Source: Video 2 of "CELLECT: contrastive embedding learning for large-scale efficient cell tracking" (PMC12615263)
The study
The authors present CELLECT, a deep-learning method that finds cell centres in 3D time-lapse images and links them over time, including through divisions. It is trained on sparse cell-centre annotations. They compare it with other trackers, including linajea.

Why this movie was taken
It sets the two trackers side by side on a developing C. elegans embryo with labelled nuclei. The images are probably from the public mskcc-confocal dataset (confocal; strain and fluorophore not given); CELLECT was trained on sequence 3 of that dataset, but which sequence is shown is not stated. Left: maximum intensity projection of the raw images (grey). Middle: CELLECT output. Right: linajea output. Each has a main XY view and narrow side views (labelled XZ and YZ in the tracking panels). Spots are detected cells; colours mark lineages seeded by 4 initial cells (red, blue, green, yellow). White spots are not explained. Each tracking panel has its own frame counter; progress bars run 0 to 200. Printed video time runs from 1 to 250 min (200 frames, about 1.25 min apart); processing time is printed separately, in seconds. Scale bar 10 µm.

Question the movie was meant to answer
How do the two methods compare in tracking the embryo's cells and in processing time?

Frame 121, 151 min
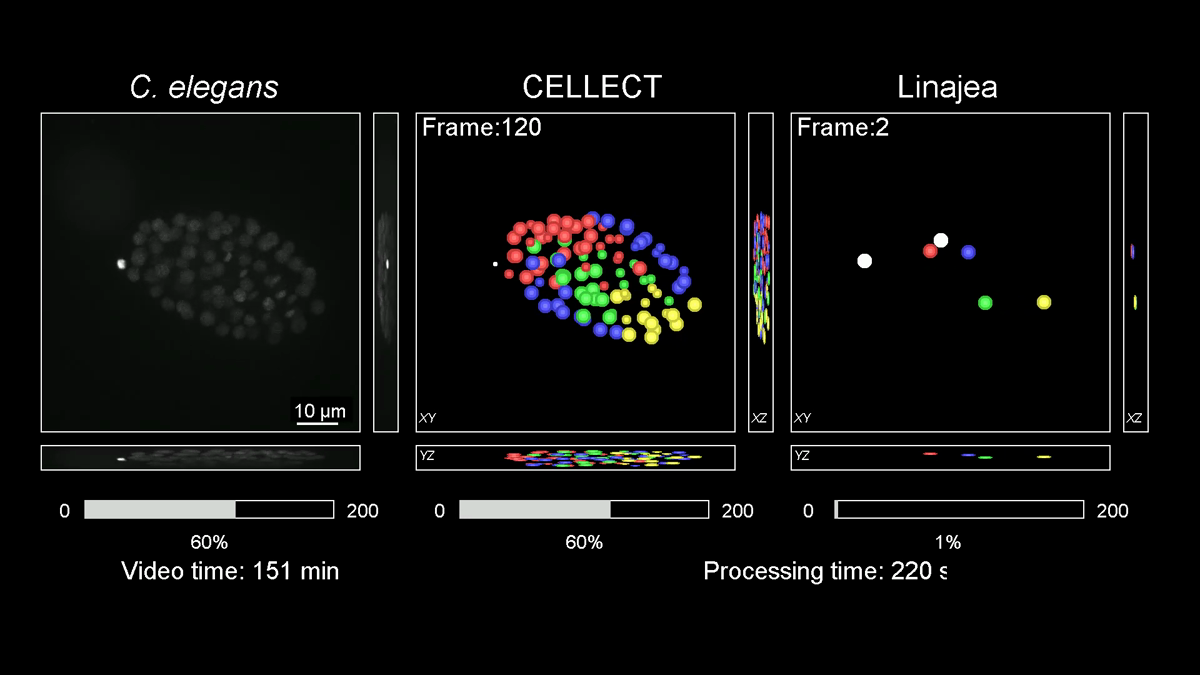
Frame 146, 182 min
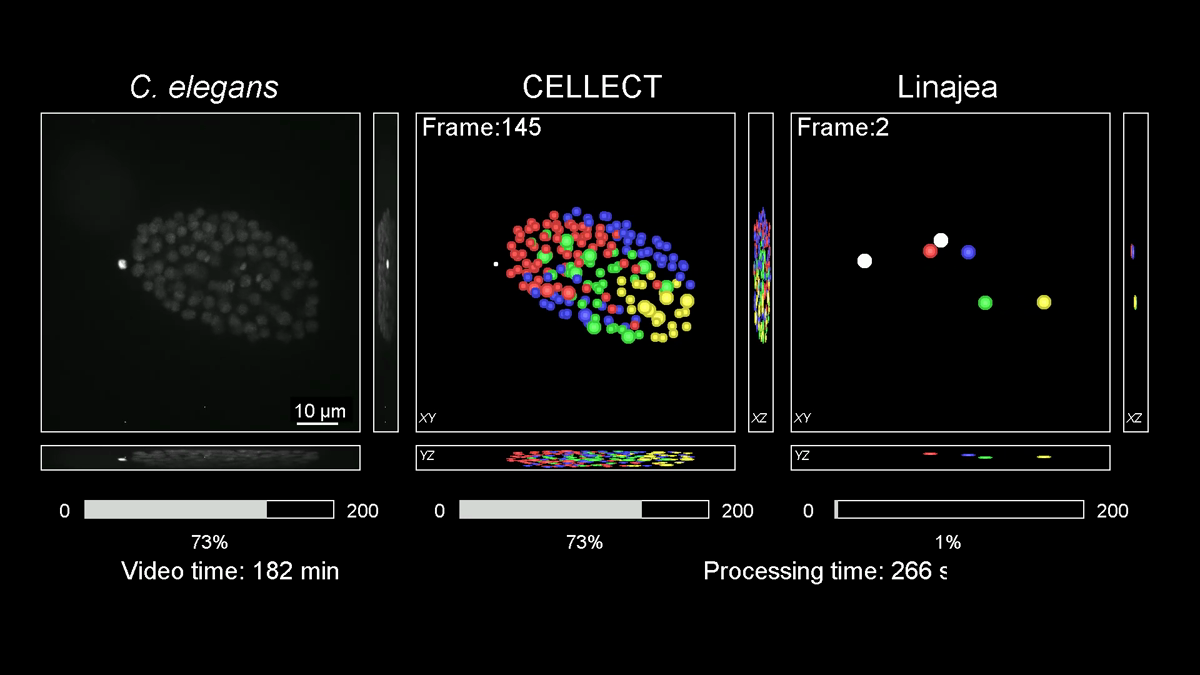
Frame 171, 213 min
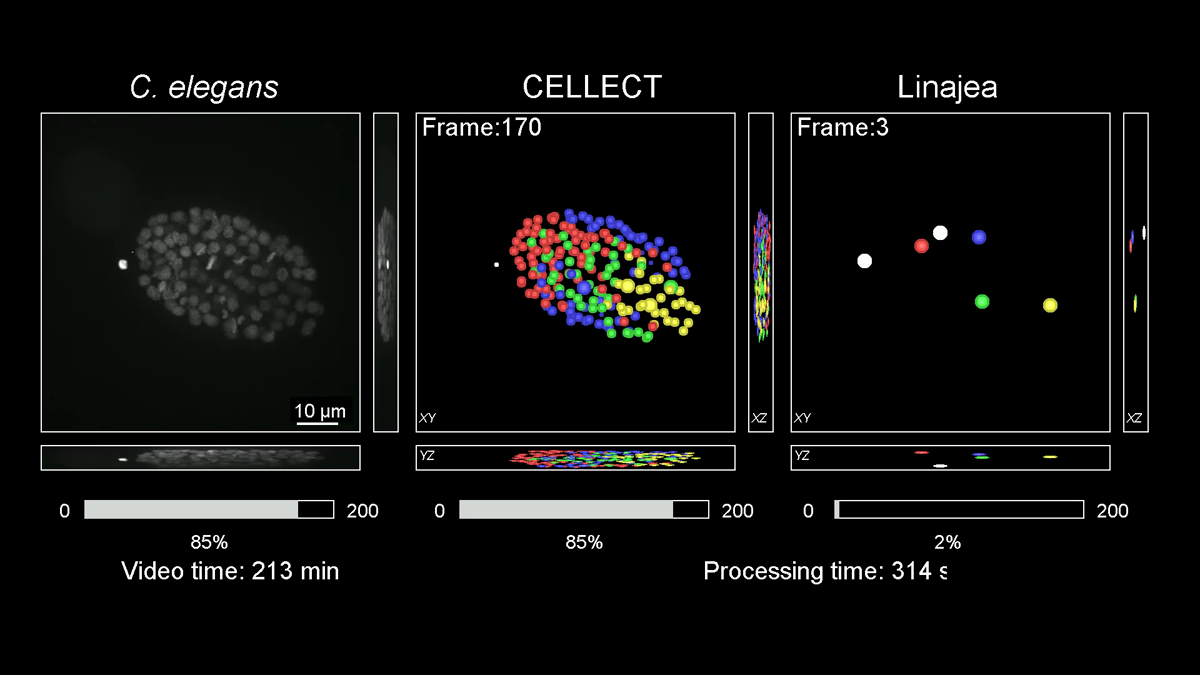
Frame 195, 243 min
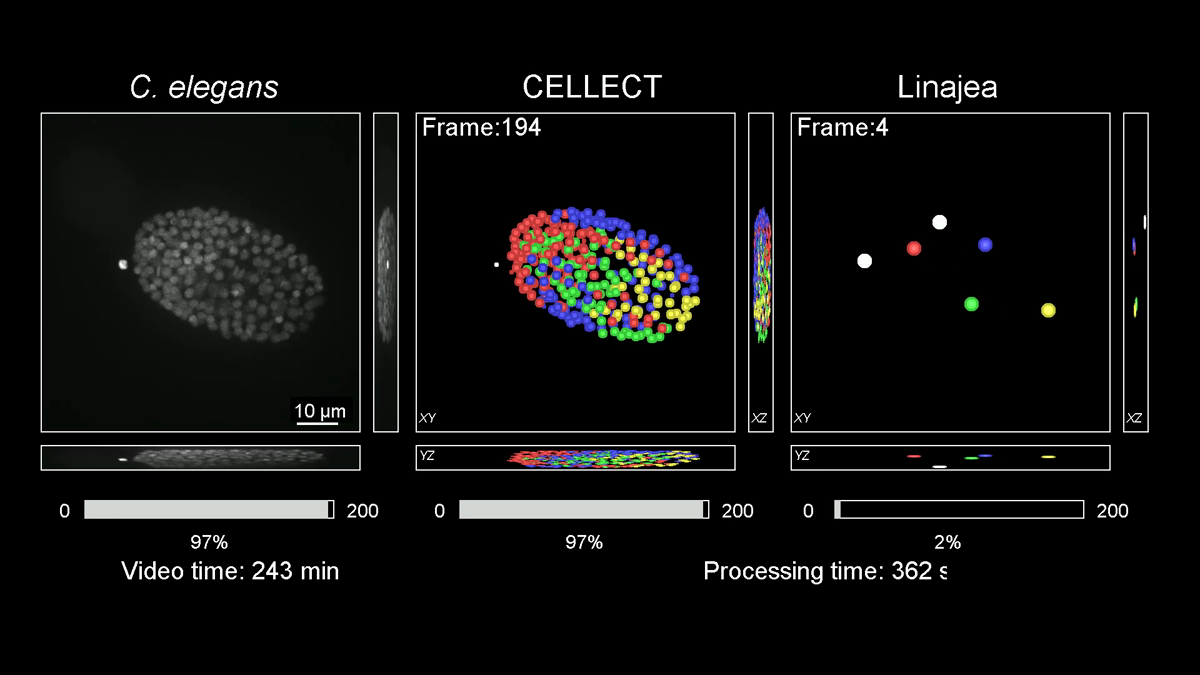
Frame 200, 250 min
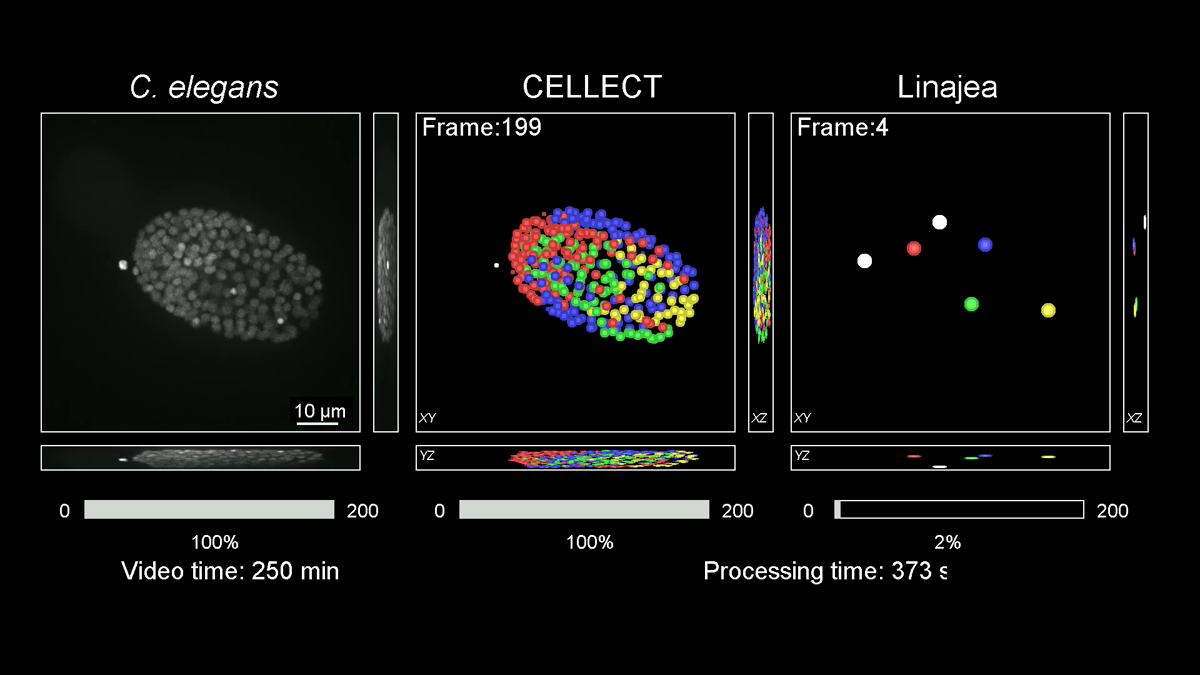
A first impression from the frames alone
Slow metaphase followed by unequal daughter fates, one daughter staying condensed. Seen: this cell holds a chromosome plate from about 231 to 237 min, against two to three minutes for most plates here, and separates near 238-240 min. One daughter fades to an ordinary interphase nucleus. The other is still a compact bright ball about 10 min later. Known: many programmed deaths in C. elegans strike one daughter soon after an asymmetric division. Inference: a delayed or checkpoint-held mitosis may come before the death of one daughter. The delay could be part of a normal asymmetric death lineage, or a segregation error that left one daughter damaged. The plate and the condensed daughter may also be unrelated nuclei stacked in projection.

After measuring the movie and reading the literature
Stalled division leaves one daughter nucleus still condensed
In one worm embryo, one cell of 63 plate events counted kept its chromosomes lined up for six frames (over six minutes) where the others took one to three, then split into one ordinary nucleus and one that stayed a small bright ball until the film ended.

What cannot be tested here comes first: this is one cell in one embryo, seen in projection, and the film ends about 11 min after it divides. Its name, its daughters' DNA content and the later fate of the bright daughter are unknown, and no other movie of the paper is listed as showing such an embryo.

In the last 20 min, one cell on the upper flank divides in an odd way. Most nuclei in this round condense, line their chromosomes up for one or two frames, and split. This cell condenses at frames 183-184, forms a plate at 185 and still has it at 190, then separates at 191. With frames 1.25 min apart, that is about 6-7.5 min.

A detector for isolated plates found 63 events: 41 lasted one frame, 19 two, two three, and only this one six. The filter can undercount, but a looser detector also ranked this cell first. Its signal is steady, one nucleus goes in and one pair comes out, and the side view agrees. Stacked cells are unlikely.

The daughters then differ. The left fades within two or three frames. The right stays small and bright for all nine remaining frames, 2.5-2.7 times its surroundings, against a control median near 1.7. It ranks first, but narrowly: a few controls reach about 2.5. Chromatin inequality at anaphase was not found. The first reader's observation is confirmed.

The meaning is less certain. The daughter may be dying, but that is inference. First-wave deaths here take about 24 min from the mother's division, so a normal death lineage is possible. Against a general link, the one other bright nucleus whose mother I could resolve came from a brief plate, and another division seems to leave a compact daughter after a brief plate. I slightly favour a chance mitotic error that delayed anaphase and harmed one daughter, but a normal death lineage is nearly as likely.

The source paper does not mention this cell in the text, figures 1 and 2 or the supplementary text; supplementary figure pages were not viewed as images. In peer review the authors state that they saw no substantial apoptotic events, while the film shows at least three very compact bright nuclei. The nearest work opened times first-wave deaths or finds caspase asymmetry in a mother's mitosis. None of the passages read reports a held metaphase before such a death.

The deciding test is to follow this cell in the public 3D stack beyond frame 200, name it, and time the same cell's plate in the other embryos.

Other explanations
1) Normal programmed-death lineage, with a long metaphase either by chance or always: about 37%. For: CELLECT colours the region blue, a lineage dividing in step with red and probably ABp (inference); first-wave deaths follow 9th-round divisions and reach corpse form on average 23.6 min after the mother's division. Against: of three other bright nuclei traced back, the one whose mother could be resolved had a brief plate (1 of 1); the other two mothers were not resolved. The cell was not named.
2) Slow telophase only, the daughter decondensing after 250 min: about 15%. For: only 11 min recorded, and a few controls are nearly as bright. Against: brightness does not decline; its sister relaxed within 2-3 frames.
3) Stacked nuclei or two successive dividing cells: about 6%. For: maximum projection; the plate turns between 185 and 186. Against: one nucleus enters, one pair leaves, steady signal, side-view spots agree.
4) Display or splice artefact: about 2%. Frames 189 and 190 show larger whole-crop change (6.6 and 6.2 against about 3.4), with a brighter background at 189, but other cells progress normally.

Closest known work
Nearest opened: PMC11525967 (passages): first-wave C. elegans deaths follow 9th-round asymmetric divisions, corpse at 23.6 min on average; helicase mutants lengthen cell cycles and delay death. Same: stage and one-daughter death. Differs: DIC timing of whole cycles; no metaphase duration in the passages read. Left as new: one wild-looking mother held at metaphase before a daughter that stays condensed, n = 1.
PMC9536578 (opened) and PMC4682117 (opened): NSM neuroblast, caspase-dependent asymmetry in the mother about 5 min before or at metaphase; the small daughter becomes a corpse in about 20 min. Differs: later cell, no metaphase delay in passages read.
PMC7145830 (opened): separase and caspase interact in division and death; wild-type zygote metaphase about 101 s, about 3 min in a separase mutant. Differs: zygote, mutant.
PMC3814331 (opened): CES-1 Snail and cdc-25.2 link cell-cycle progress to a death lineage; S-to-M arrest, not a metaphase hold.
PMC10565243 (opened): precocious or ectopic deaths in puf-8 mutants; no metaphase timing in passages read.
PMC2991249 (title and abstract only): spindle-checkpoint-dependent anaphase block.

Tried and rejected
Linking elongated objects alone merged neighbours: its longest tracks, 13 and 10 frames, include touching nuclei. Size, solidity and shape limits were tightened and checked by eye. Aperture sums suggested a 1.2-1.5-fold brighter right daughter, but mask-based sums changed sign between frames, so unequal chromatin is not claimed. An early colour overlay used a wrong panel offset and was redone. Backtracking the nucleus near 233,291 was too uncertain to find its mother, and the mother plate of the one near 280,321 was not resolved. Exact lineage naming was not possible from a projection. A search on replication stress and extrusion returned no matching paper.

